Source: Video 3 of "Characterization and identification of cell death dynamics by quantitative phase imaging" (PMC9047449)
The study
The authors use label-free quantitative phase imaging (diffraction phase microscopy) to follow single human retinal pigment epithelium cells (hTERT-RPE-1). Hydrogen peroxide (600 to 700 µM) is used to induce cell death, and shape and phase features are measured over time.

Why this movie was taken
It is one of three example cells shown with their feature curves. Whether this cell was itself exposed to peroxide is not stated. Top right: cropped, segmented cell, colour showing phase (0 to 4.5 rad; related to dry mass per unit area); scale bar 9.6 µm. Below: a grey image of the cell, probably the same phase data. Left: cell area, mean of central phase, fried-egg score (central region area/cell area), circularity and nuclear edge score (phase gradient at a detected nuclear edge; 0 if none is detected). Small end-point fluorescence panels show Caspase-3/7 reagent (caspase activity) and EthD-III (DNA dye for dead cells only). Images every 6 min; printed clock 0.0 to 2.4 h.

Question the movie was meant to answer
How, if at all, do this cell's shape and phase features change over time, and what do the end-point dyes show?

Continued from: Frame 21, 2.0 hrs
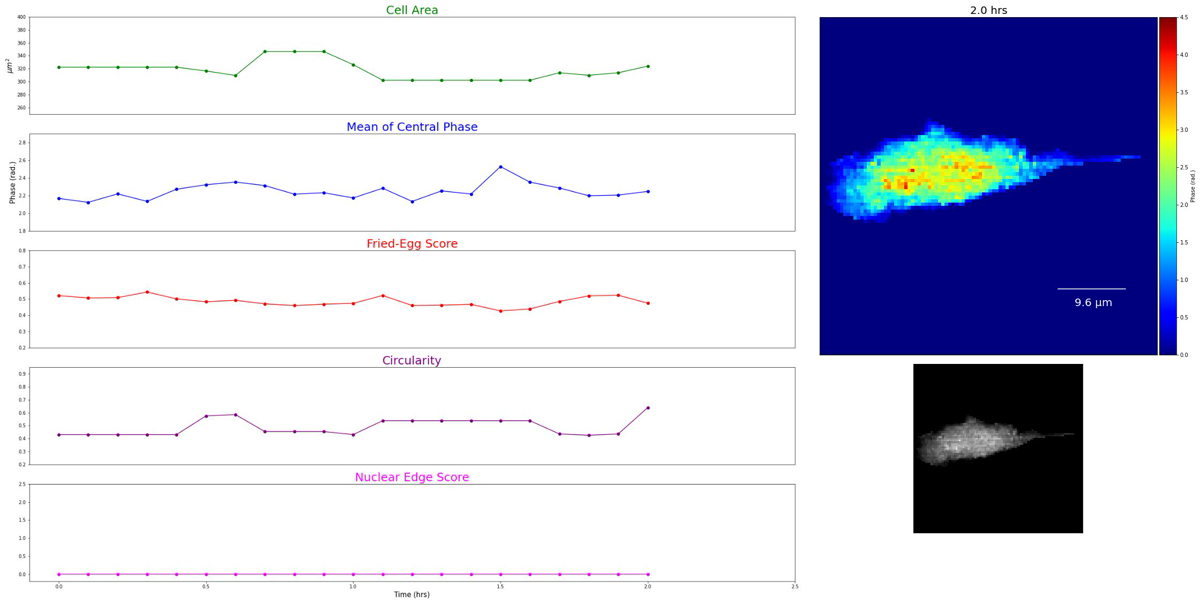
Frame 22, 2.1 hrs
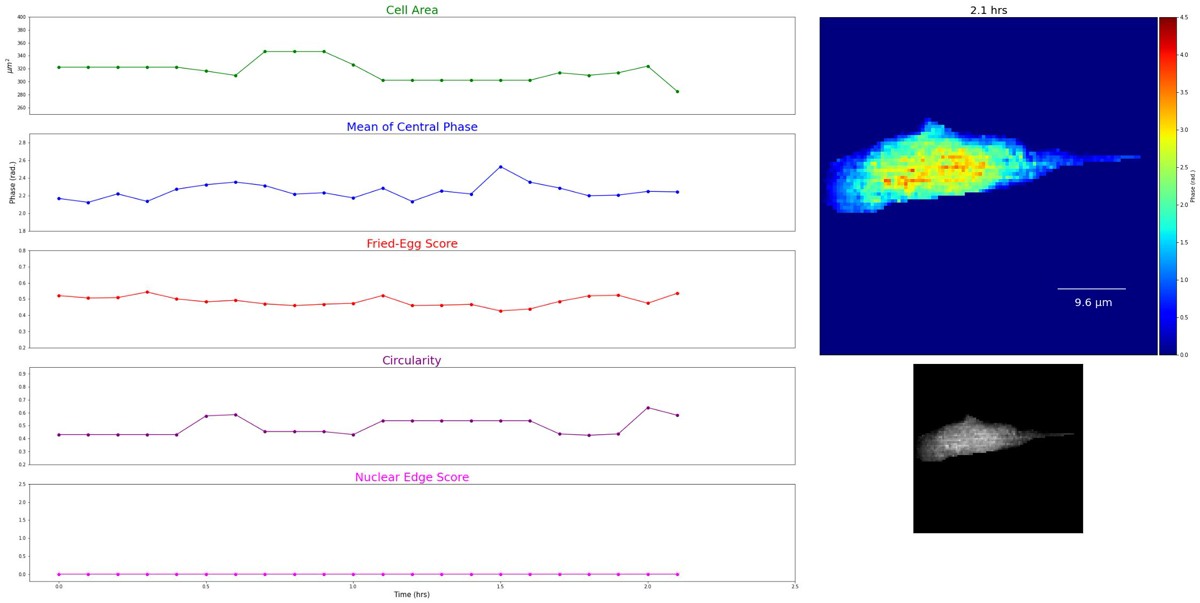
The cell stays attached with its core unchanged, and most of its apparent shrinkage is probably not real contraction. Area falls within 6 minutes from about 324 to 285 µm², the lowest yet, but mean central phase stays near 2.25 rad, and core and margins alike change by no more than about 0.02 rad. The central region also holds at about 153 µm², so the fried-egg score rises to about 0.54 only because the outline is smaller. Pulling that rim's mass into the core should have raised its phase slightly.

The loss is mainly along one flank, which again ends in a straight line where fairly dense cytoplasm meets background without a thin taper. That favours a clipped outline, although some lamella withdrawal is possible. The rim that came into view at 2.0 h is largely cut off again there.

The process is still drawn as a thin thread with its tip in place and with much the same phase along it, again bounded by a sharp drop to zero on one side. This second outline therefore does not show that the tail has emptied. With no rounding, clear blebs or nuclear edge, death is still unsupported.

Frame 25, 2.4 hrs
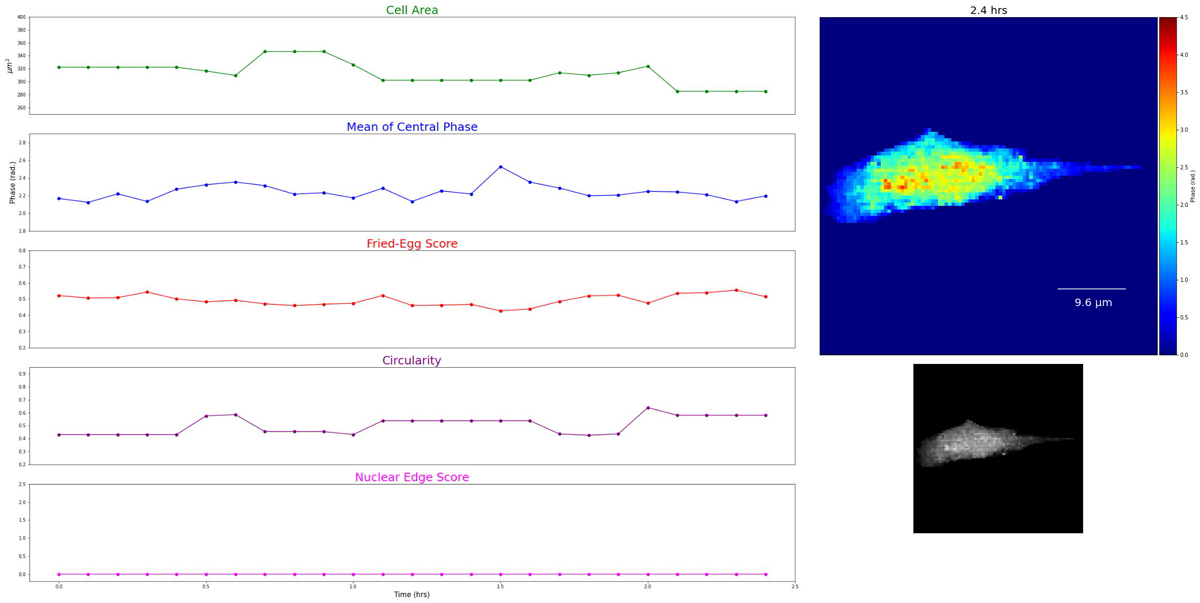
The cell remains attached and polarised, with no sustained change in its mass. Area (about 285 µm²) and circularity (about 0.58) repeat exactly, while mean central phase eases from 2.24 to 2.13 rad and recovers to 2.20. A leak through a failed membrane should not reverse like this.

In the last 6 minutes a thin taper reappears beside the formerly straight flank, while the opposite margin loses some of its thin rim and the dense core stays nearly in place. The same outline has probably shifted across the cell, which strengthens the view that the 2.1 h shrinkage was largely clipping. The process is still drawn as a thread of about 0.5-0.7 rad, somewhat fainter than the process was at 1.9 h. Slight thinning of the tail is possible, but the narrow outline prevents a firm reading. The isolated dense spots near its base are too brief to call blebs.

Over 2.4 hours no feature shows a lasting death-like trend, and the nuclear edge score stays at 0. No dye panel appears here, so caspase activity and membrane integrity remain unanswered, as does sublethal oxidative damage.

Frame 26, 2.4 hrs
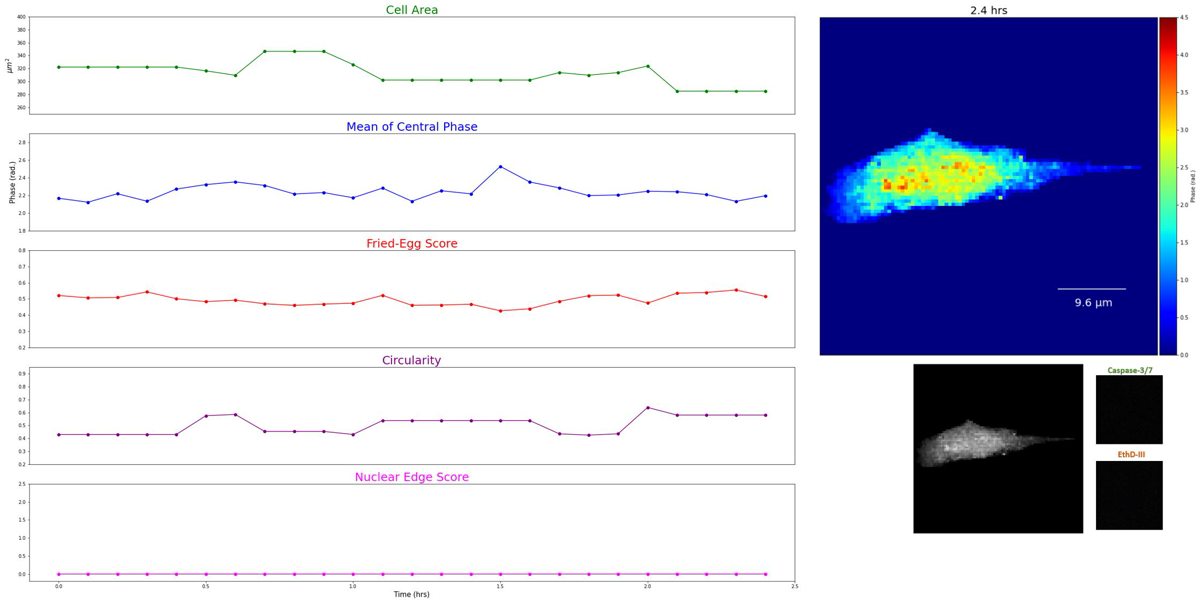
The cell most likely ends the recording alive: no signal above background appears in either dye panel, while its shape and every feature value are unchanged because this is the same time point. Caspase-3/7 reagents generally light up once active executioner caspases cut them, so the dark panel argues against apoptosis being under way. EthD-III is kept out by an intact plasma membrane and brightens on binding DNA, so its dark panel argues against lysis.

This answers the dye questions I left open and fits the phase record: dry mass stayed in the core and the cell stayed elongated. The area and circularity steps therefore more probably reflect segmentation, with perhaps some edge remodelling, than dying.

The study's two other example cells make the comparison. One ends positive for both dyes, having spread from about 312 to 420 µm², lost central phase and gained a nuclear edge. The other is positive for EthD-III only, having swelled by 1.4 h and fallen from about 2.6 to 1.1 rad without any nuclear edge. The present cell does neither; a zero nuclear edge score alone would not have excluded lysis. Weak signal could still be missed. Sublethal oxidative damage, or death beginning later, remains possible, and without knowing whether peroxide was present, survival cannot be called resistance.

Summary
This RPE-1 cell probably keeps its elongated shape by balancing actomyosin tension against adhesions. Phase tracks dry mass per unit area, and the thick body, probably nucleus and crowded cytoplasm, stays dense for 2.4 hours while the drawn thin edges vary. Area starts near 322 µm², dips to 309 at 0.6 h, steps to 347 at 0.7-0.9 h, sits at 302 from 1.1 to 1.6 h, reaches 324 at 2.0 h and ends near 285. Long runs of identical values suggest reused outlines, and at most steps the edge moves from a taper to an abrupt cut or back, so segmentation dominates, with perhaps some real margin remodelling. Mean central phase mostly stays at 2.1-2.35 rad. Its swings at 1.1-1.2 h and its jump to 2.53 at 1.5 h change core, margin and process by similar amounts, so they are mostly baseline shifts, not condensation or leakage. From 2.0 h the process is drawn as a thread, but mostly because dense parts of it fall outside the outline. No rounding, clear blebbing or sustained mass loss appears. At the end neither dye shows a visible signal, so the cell is most likely alive.

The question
The features fluctuate but show no sustained death-like pattern. Central phase begins and ends near 2.2 rad, and the fried-egg score varies between 0.43 and 0.56, ending near its initial 0.52. Circularity rises from 0.43 to 0.58 although the cell stays elongated, and area ends about 11% lower, largely through outline changes. The nuclear edge score remains 0. The 0.0 and 2.4 h frames show the preserved body; the 2.4 h panels show no visible caspase-3/7 or EthD-III signal, arguing against apoptosis and membrane rupture. The study's two other example cells show what dying looks like with the same readouts: one spreads from about 312 to 420 µm², gains a nuclear edge and ends positive for both dyes; the other swells, loses over half its central phase without a nuclear edge and ends EthD-III positive only. This cell does neither. The movie answers its descriptive question clearly, but the causes of the edge changes only partly. It cannot show whether the cell resisted peroxide, because exposure is unstated.

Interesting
First, the process changes from a broad arm (0.0-1.9 h) to a thread (2.0-2.4 h) without its tip pulling in. It could suggest a retraction fibre held by adhesions, but at 2.0 h the densest strip of the process vanishes outright while the strip beside it keeps its phase, so clipping is the better explanation. The thread is somewhat fainter by 2.4 h, so slight real thinning is possible; my confidence is low. Unsegmented phase images with labelled membrane and paxillin would test this.

Second, a pointed peak forms on one flank where the edge was smooth at 0.0 h. A low nub shows at 0.5-0.9 h, and a clear peak is present from 1.1 h to the end under several different outlines. It may mark a local adhesion under tension. My confidence is low to moderate; imaging F-actin and paxillin, then inhibiting myosin II, would show whether it depends on contraction.

Third, a compact dense spot about 1 µm across becomes distinct toward the broad end of the body at 1.5 h and remains obvious until 2.0 h, with dense specks in the same area to 2.4 h. The dense zone as a whole does not move clearly: its centre stays near the middle of the body throughout. The spot could be clustered organelles or a fixed phase artefact. My confidence is low; simultaneous DNA and mitochondrial labels could identify it.

